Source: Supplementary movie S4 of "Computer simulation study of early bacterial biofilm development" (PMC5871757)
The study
The authors model early, two-dimensional biofilm microcolonies as growing, dividing rod-shaped particles that also diffuse, and compare the simulations with microscope images of the rod-shaped bacterium Pseudomonas putida.

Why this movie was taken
It is one of four time-lapses of individual surface-associated cells, from two strains (wild-type KT2442 and a fleQ deletion mutant), each with and without dextran sulfate, a polymer added to raise the viscosity of the medium. This one shows wild-type KT2442 with dextran sulfate (probably 0.25%; the concentration is not stated for this movie). Cells were allowed to attach for only five minutes in polystyrene wells and were kept in LB medium at room temperature. Single panel, grey-scale, phase contrast, 40X objective, inverted microscope; no fluorescent marker. The small bright rods are bacteria. The related figure compares positions at 0 and 10 minutes; the movie has 61 frames, with frame interval not stated. No printed clock or scale bar.

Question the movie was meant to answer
What do individual cells on the surface do over time in this medium, and how much, if at all, do their positions change?

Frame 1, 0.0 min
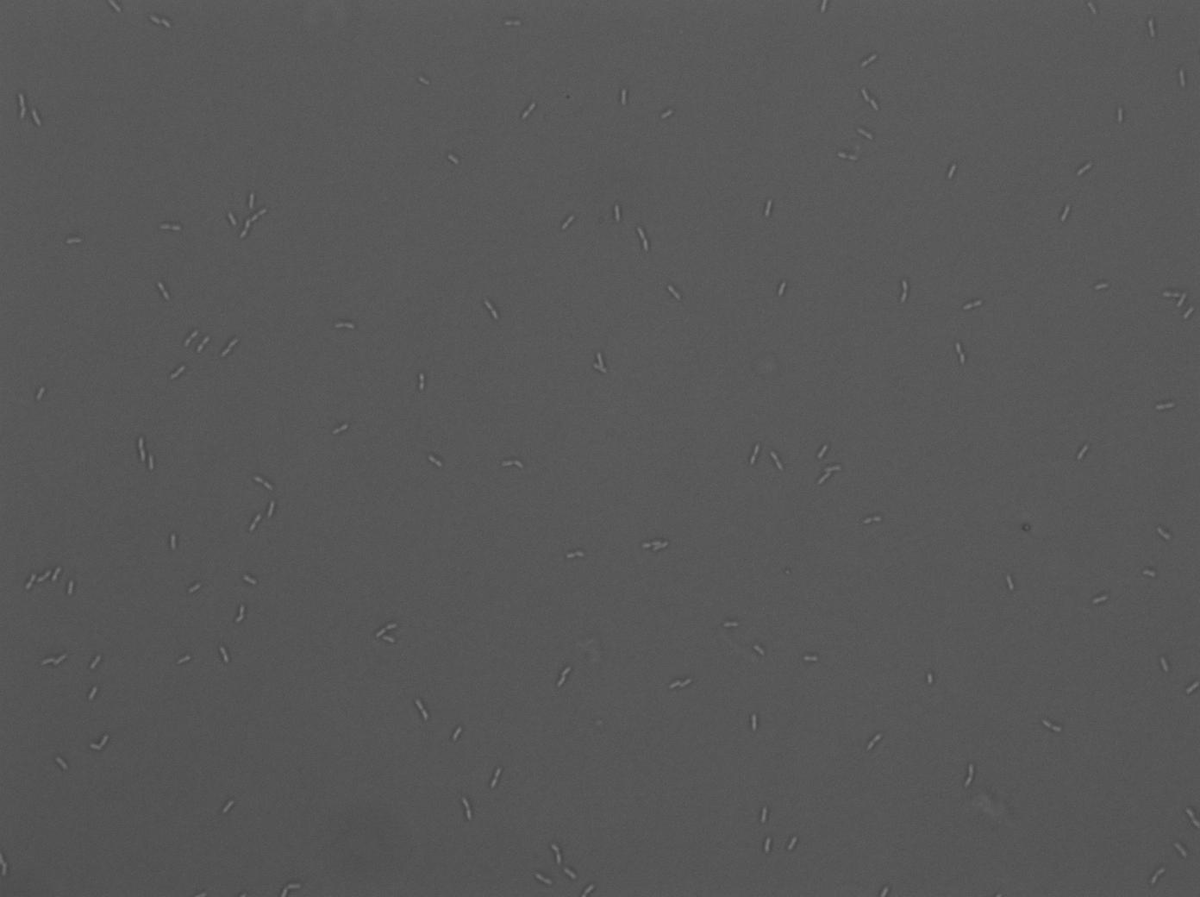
These are wild-type Pseudomonas putida cells at the very start of surface colonisation, sparsely settled on polystyrene after only five minutes of attachment. In other work, this species swims with a tuft of polar flagella and holds on through LapA, a huge adhesin kept on the outer membrane when cyclic di-GMP is high and cut loose by the protease LapG when it falls. FleQ controls both flagellar and adhesion genes, which is why its mutant is the comparison strain. None of these molecules is visible here; phase contrast shows only cell bodies.

The rods lie flat in one focal plane, pointing in all directions, so no flow or neighbour contact has aligned them. Most stand alone. Many look pinched at mid-length, and others sit as end-to-end pairs, some bent into a V, as expected of growing cells in LB that are dividing or have just divided. The looser clusters of three or four may be recent relatives or chance neighbours.

The movie tests whether such cells drift, pivot or stay anchored. Dextran sulfate should slow diffusion by raising viscosity, but a cell held by adhesin would stay put in any medium. One frame cannot yet separate these.

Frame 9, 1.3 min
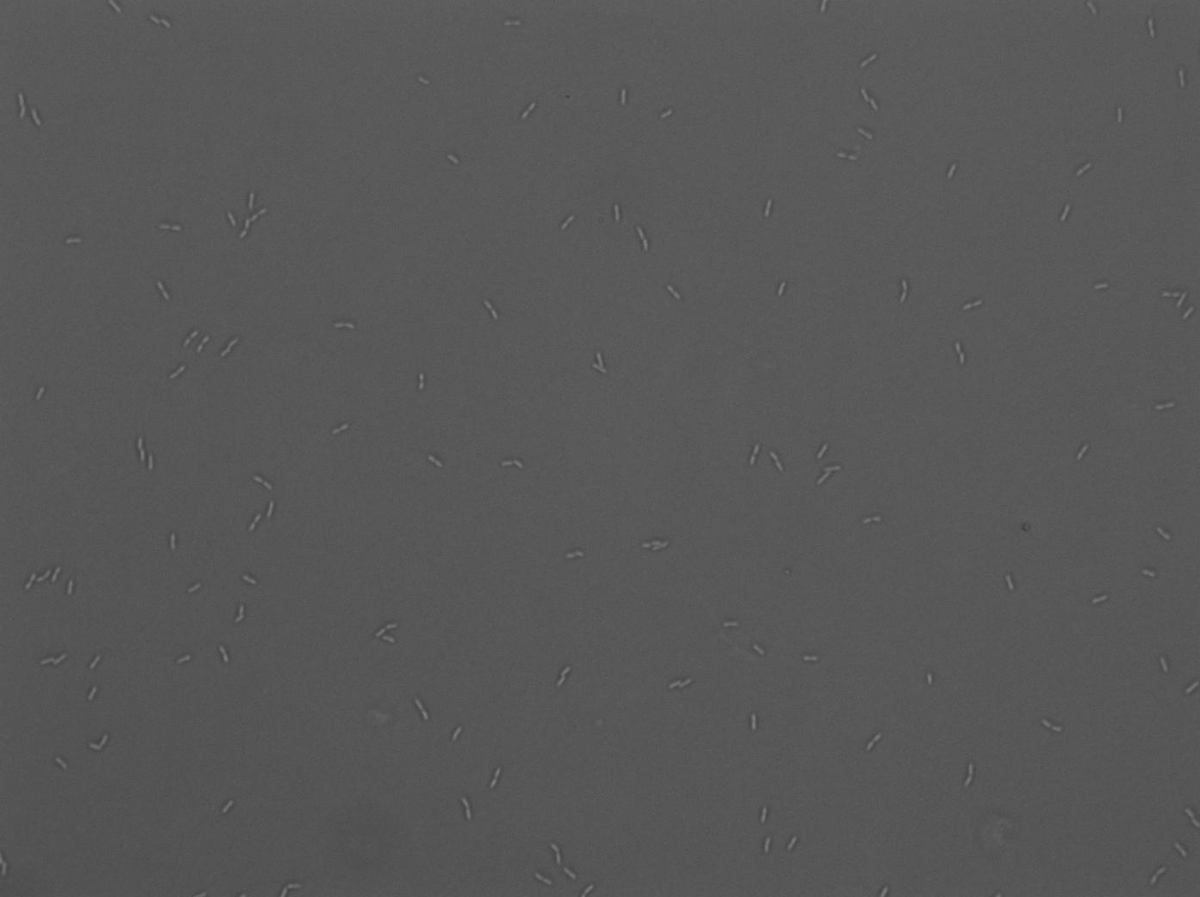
The cells are holding their places on the polystyrene. Over these 1.3 min, singles, V-shaped pairs and loose clusters keep their spacing, and the field as a whole has barely shifted. I see no cell swim off, land or separate from its partner.

This favours anchoring over viscous slowing. A free rod this size in water should wander several micrometres and turn right round in this time, and even a several-fold rise in viscosity should leave visible motion. Because whole rods do not pivot either, each is probably held along its side or at several points, not by one pole or flagellum. LapA is a likely holdfast, though nonspecific sticking to plastic would look the same.

The cells may already be growing: their typical length is about 3% greater than at the start, hard to see in any single rod. Blurred, out-of-focus patches shift, appear and fade, so the liquid above is probably not frozen.

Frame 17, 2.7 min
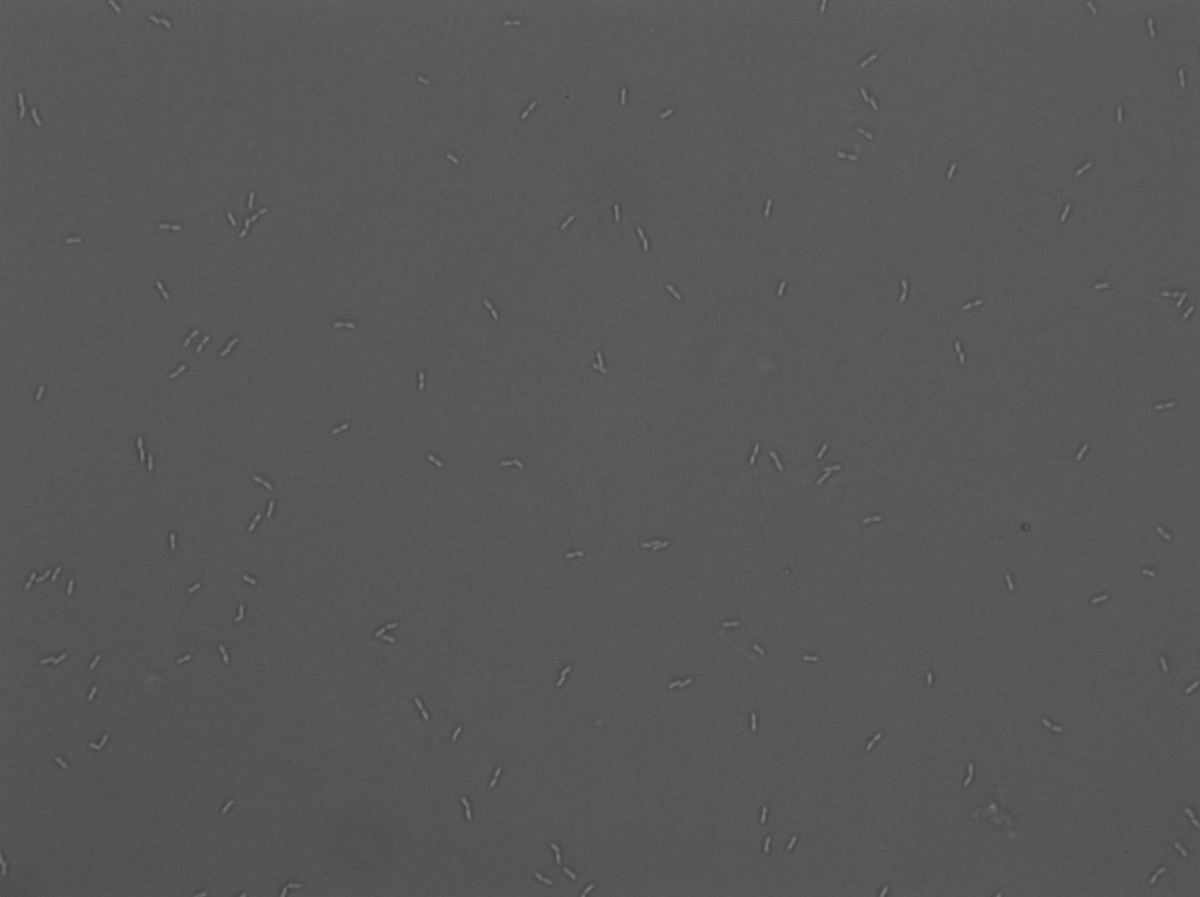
The attached cells keep their hold on the plastic and are growing there. Their typical length is about 7% greater than at the start, while their width is unchanged, so the rods are elongating rather than blurring. A constricted rod at the lower right has bent further at its middle, to nearly twice its starting angle, as if its halves were pushing against each other; most other cells keep their angles.

I see no cell leave, land or swing about one pole. With roughly a hundred rods and no loss, detachment is probably slower than about 1% of cells per minute. In other pseudomonads, early polar contact is often reversible, with cells spinning or letting go, so these rods have probably already passed to firmer, lengthwise attachment, or the weakly held ones left before filming.

The liquid above offers a contrast: a blurred patch near a pair of cells low in the field has shifted and sharpened into a loose, grainy clump, probably an aggregate or debris drifting toward the focal plane. This strengthens the case that adhesion, rather than viscosity alone, holds the rods still.

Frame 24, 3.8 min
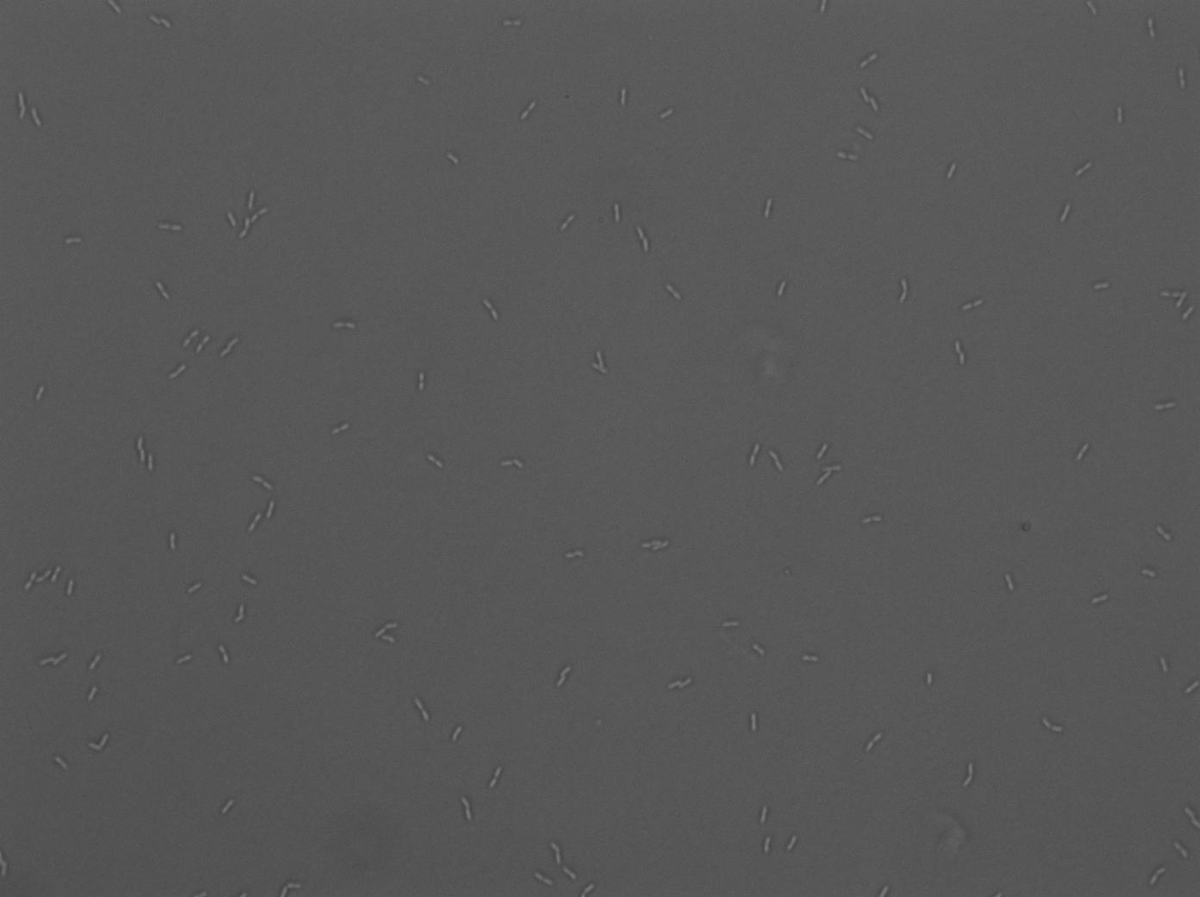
The attached cells stay put while their bodies lengthen: by 3.8 min a typical rod is about 10% longer than at the start, and the bend of the constricted rod at the lower right has opened from roughly 20° to nearly 50°. The cell middles have not travelled, so the poles must be creeping outward over the plastic. The hold therefore resists drift but lets the wall slide or re-bond as the cell grows. I see no arrival or departure.

The medium itself provides a useful control. The loose clump near the bent pair low in the field wandered toward that pair, then away and partly back, covering a few cell lengths while blurring again. I earlier suggested it was drifting toward the focal plane, but it is not simply settling. Its reversals, and a second hazy patch that changes shape while staying roughly in place, suggest diffusion or local stirring rather than steady flow. Since this larger body moves in the same liquid, thickening by dextran sulfate alone cannot explain the stillness of much smaller cells. The nearby pair did not shift or swing, which again fits firm adhesion, whether by LapA or nonspecific sticking.

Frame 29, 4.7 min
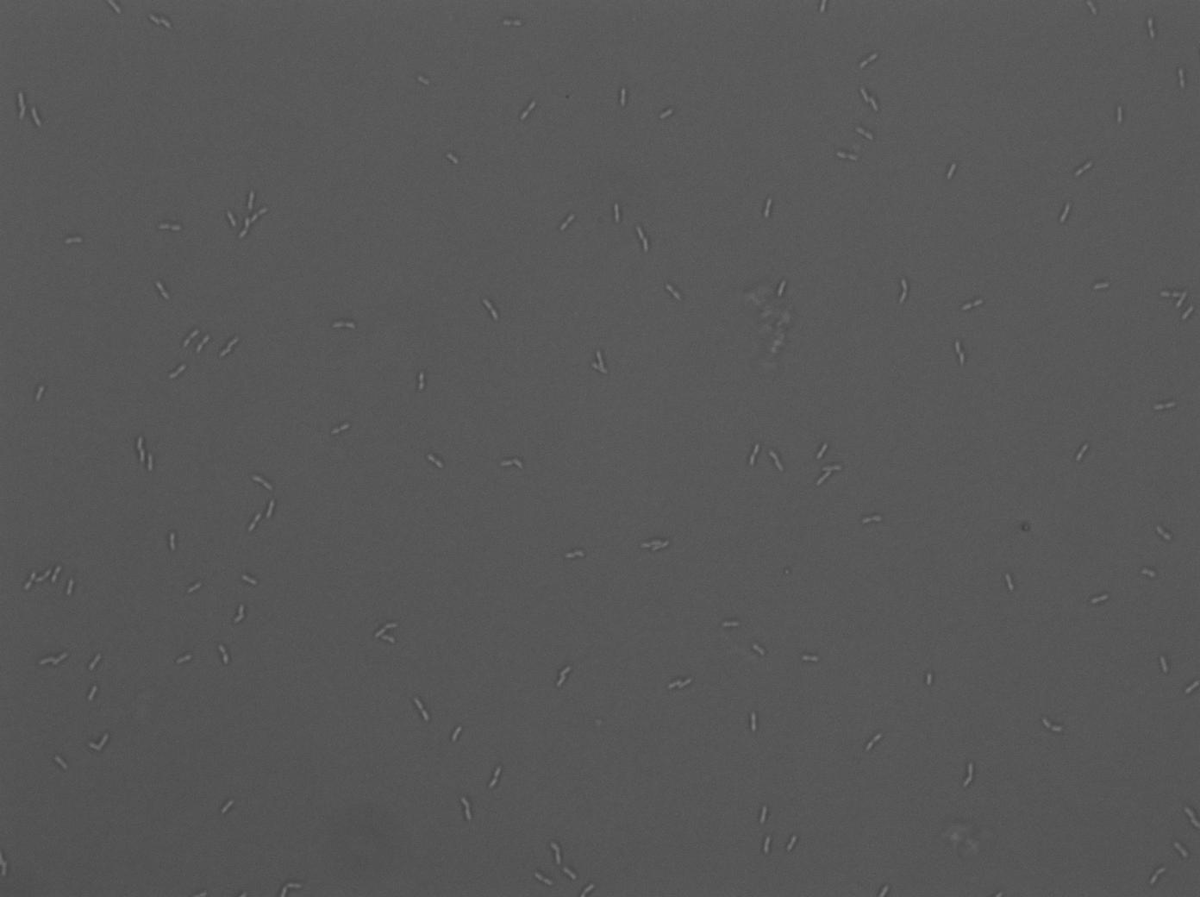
The attached cells still hold their places through 4.7 min while they go on lengthening, now by about 13% since the start. I see no departure or landing, so the adhesion account stands.

The more obvious change is in the liquid above them. The second hazy patch, near an isolated rod in the upper half of the field, sharpened steadily into a loose, branching string of grains about three to four cell lengths long. The rods stayed equally sharp, so the focus did not shift; the aggregate itself probably sank or turned toward the surface. Its grains do not look clearly rod-shaped, so it may be debris or medium components clumped with the polymer rather than a cluster of cells, though this contrast cannot decide. The clump low in the field also became grainier, with only a small displacement.

The isolated rod did not swing or shift as the aggregate came close. Nothing shows that the two touch, so this is not a test of how strongly the cell is held.

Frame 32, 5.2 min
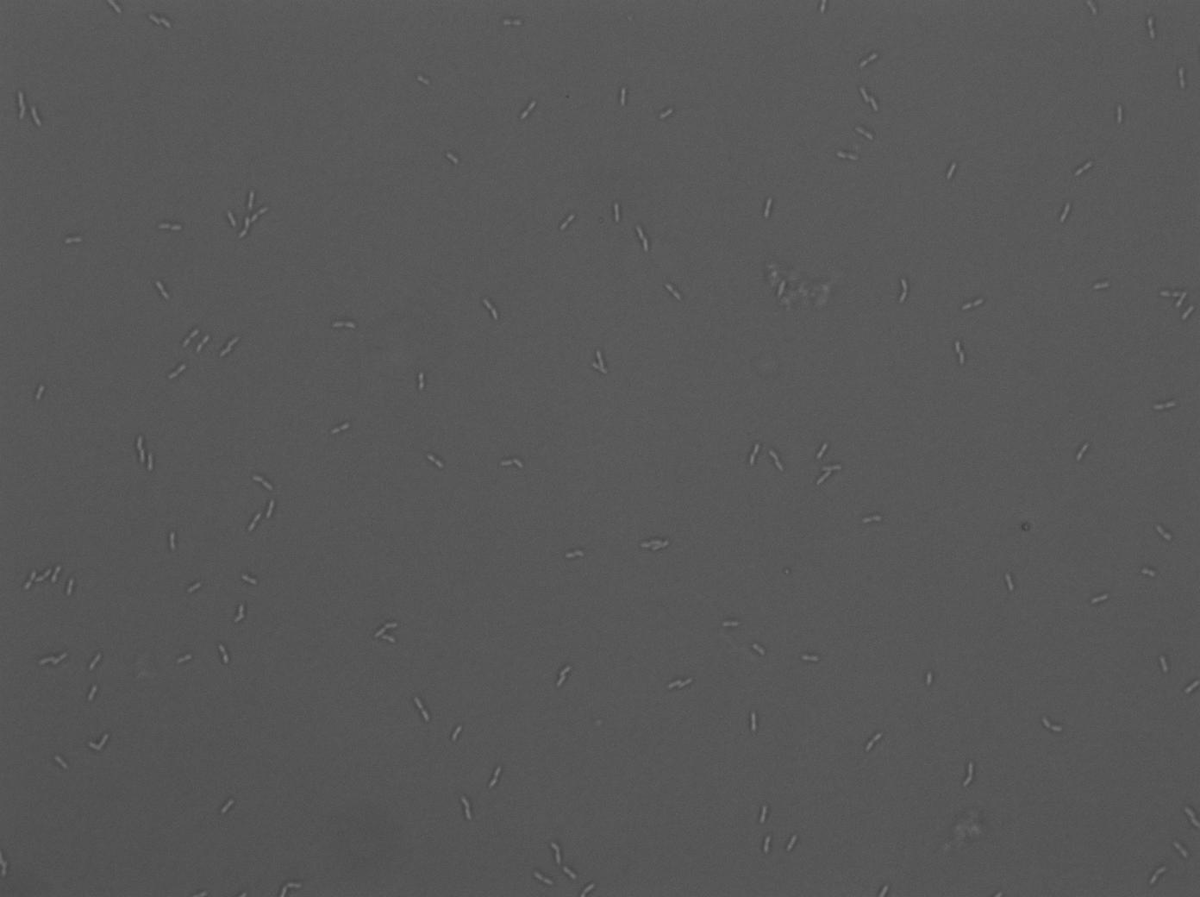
The attached cells still hold position and angle at 5.2 min, with no visible landing, departure or completed division, while the aggregate beside the isolated rod in the upper half of the field turns sharply. Between 4.7 and 5.0 min its loose string of grains went from lying beside and below the cell, to a column across it, to a band stretching sideways past it, then changed much less by 5.2 min. A body several cell lengths long that reorients within about 20 s is clearly free to rotate, so the polymer-thickened liquid cannot by itself be immobilising the smaller rods.

The aggregate now overlaps the rod in projection, yet the cell neither swings nor slides. If they touch, the cell's hold resists a gentle tug; if the aggregate is passing just above, nothing has been tested. Its slower movement after 5.0 min could mean it has snagged on the cell or the plastic, but that is a guess that needs longer overlap to support it. The clump low in the field also changed shape, again without disturbing nearby cells.

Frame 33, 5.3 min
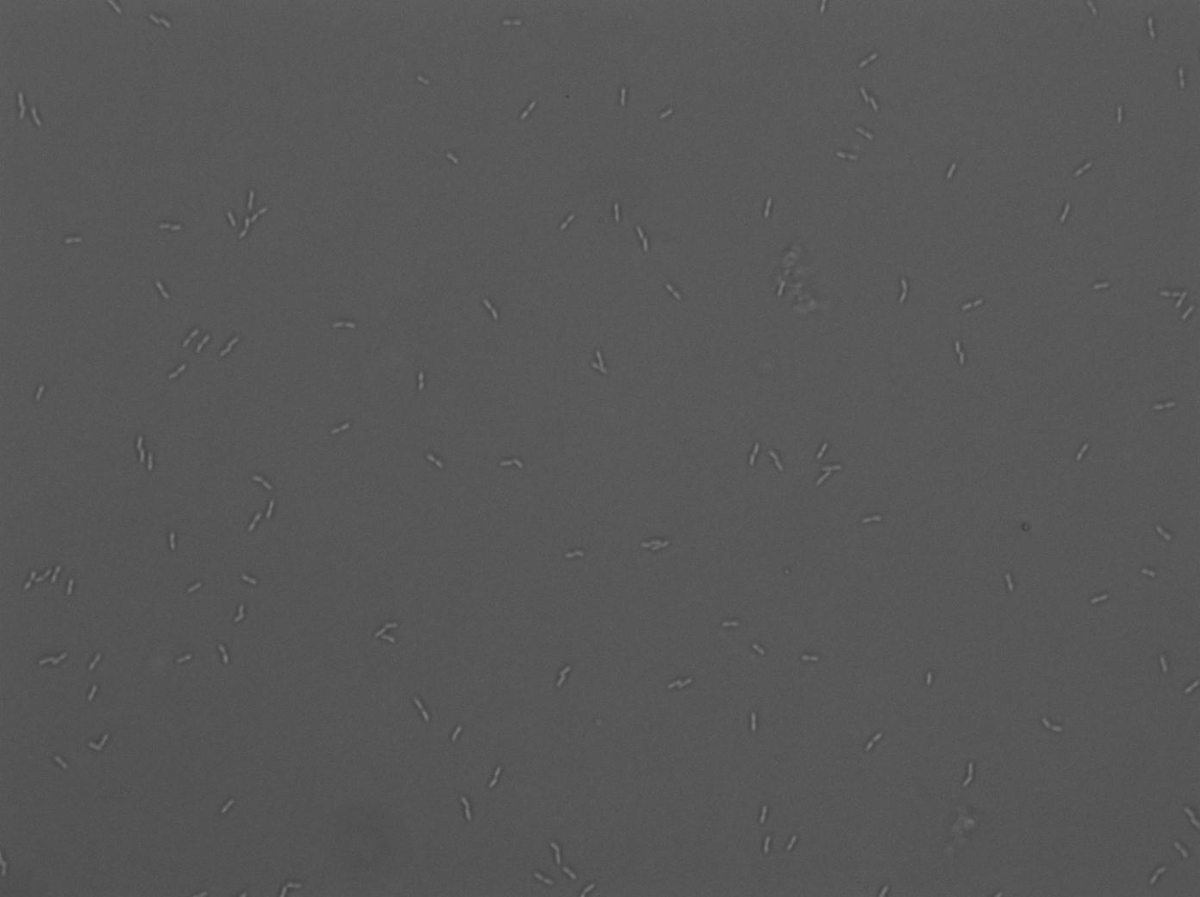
The bacteria remain anchored at 5.3 min, while the aggregate beside the isolated rod in the upper half of the field has turned again. Its grains stretched sideways past the cell at 5.2 min; within about 10 s they have regrouped into a slanting column just beside it, reaching from above the cell to below and away from it. The slowing I took as a possible sign of snagging did not last, so firm trapping on the plastic now looks less likely. A single flexible tether to the cell remains possible, because the aggregate turns while staying close, but a body tumbling freely just above would look the same.

The rod itself keeps its place and angle, as do the cells around it, so whatever turns the aggregate (diffusion or local stirring) does not visibly move them. This again points to adhesion rather than viscosity alone. I see no landing, departure or completed division.

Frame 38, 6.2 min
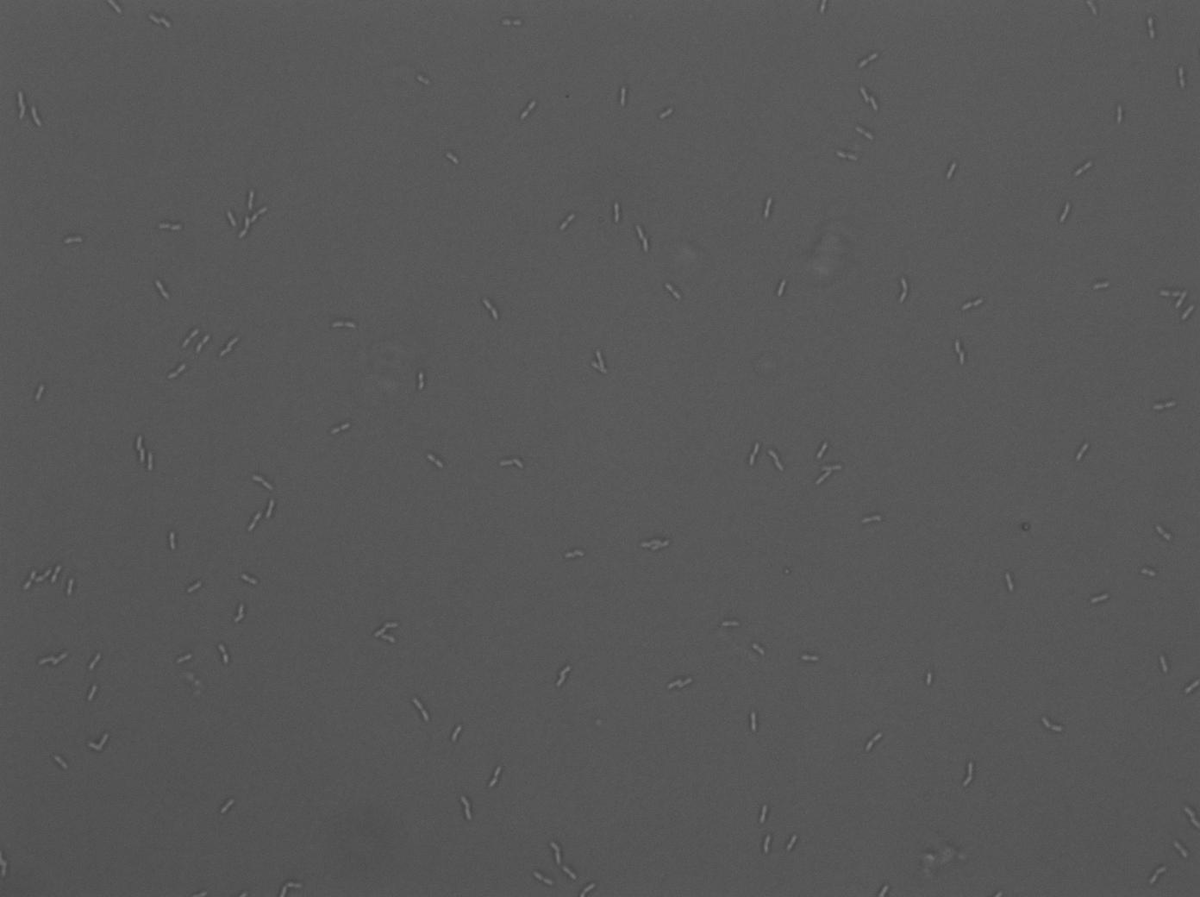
The isolated rod in the upper half of the field keeps its hold on the plastic as the aggregate beside it drifts off. The aggregate turned and blurred, came back close to the cell at about 5.8 min, then withdrew, and by 6.2 min it is a hazy patch a cell length or more away. The rods are still sharp, so it has probably risen away from the surface. The short tether I considered now looks unlikely: the aggregate was probably just passing, and the cell's adhesion was never really tested.

The low clump moved about two cell lengths in roughly the opposite direction, and other hazy patches strengthened elsewhere, one becoming grainy beside a rod in the lower left. Such uncoordinated movement argues against uniform flow and fits diffusion or local stirring.

No attached cell visibly leaves or lands. With about a hundred rods and no loss in 6.2 min, detachment is probably below about 0.5% of cells per minute. The only displacement the cells make is their own growth, about 16% in length since the start, which spreads the poles and leaves the middles in place.

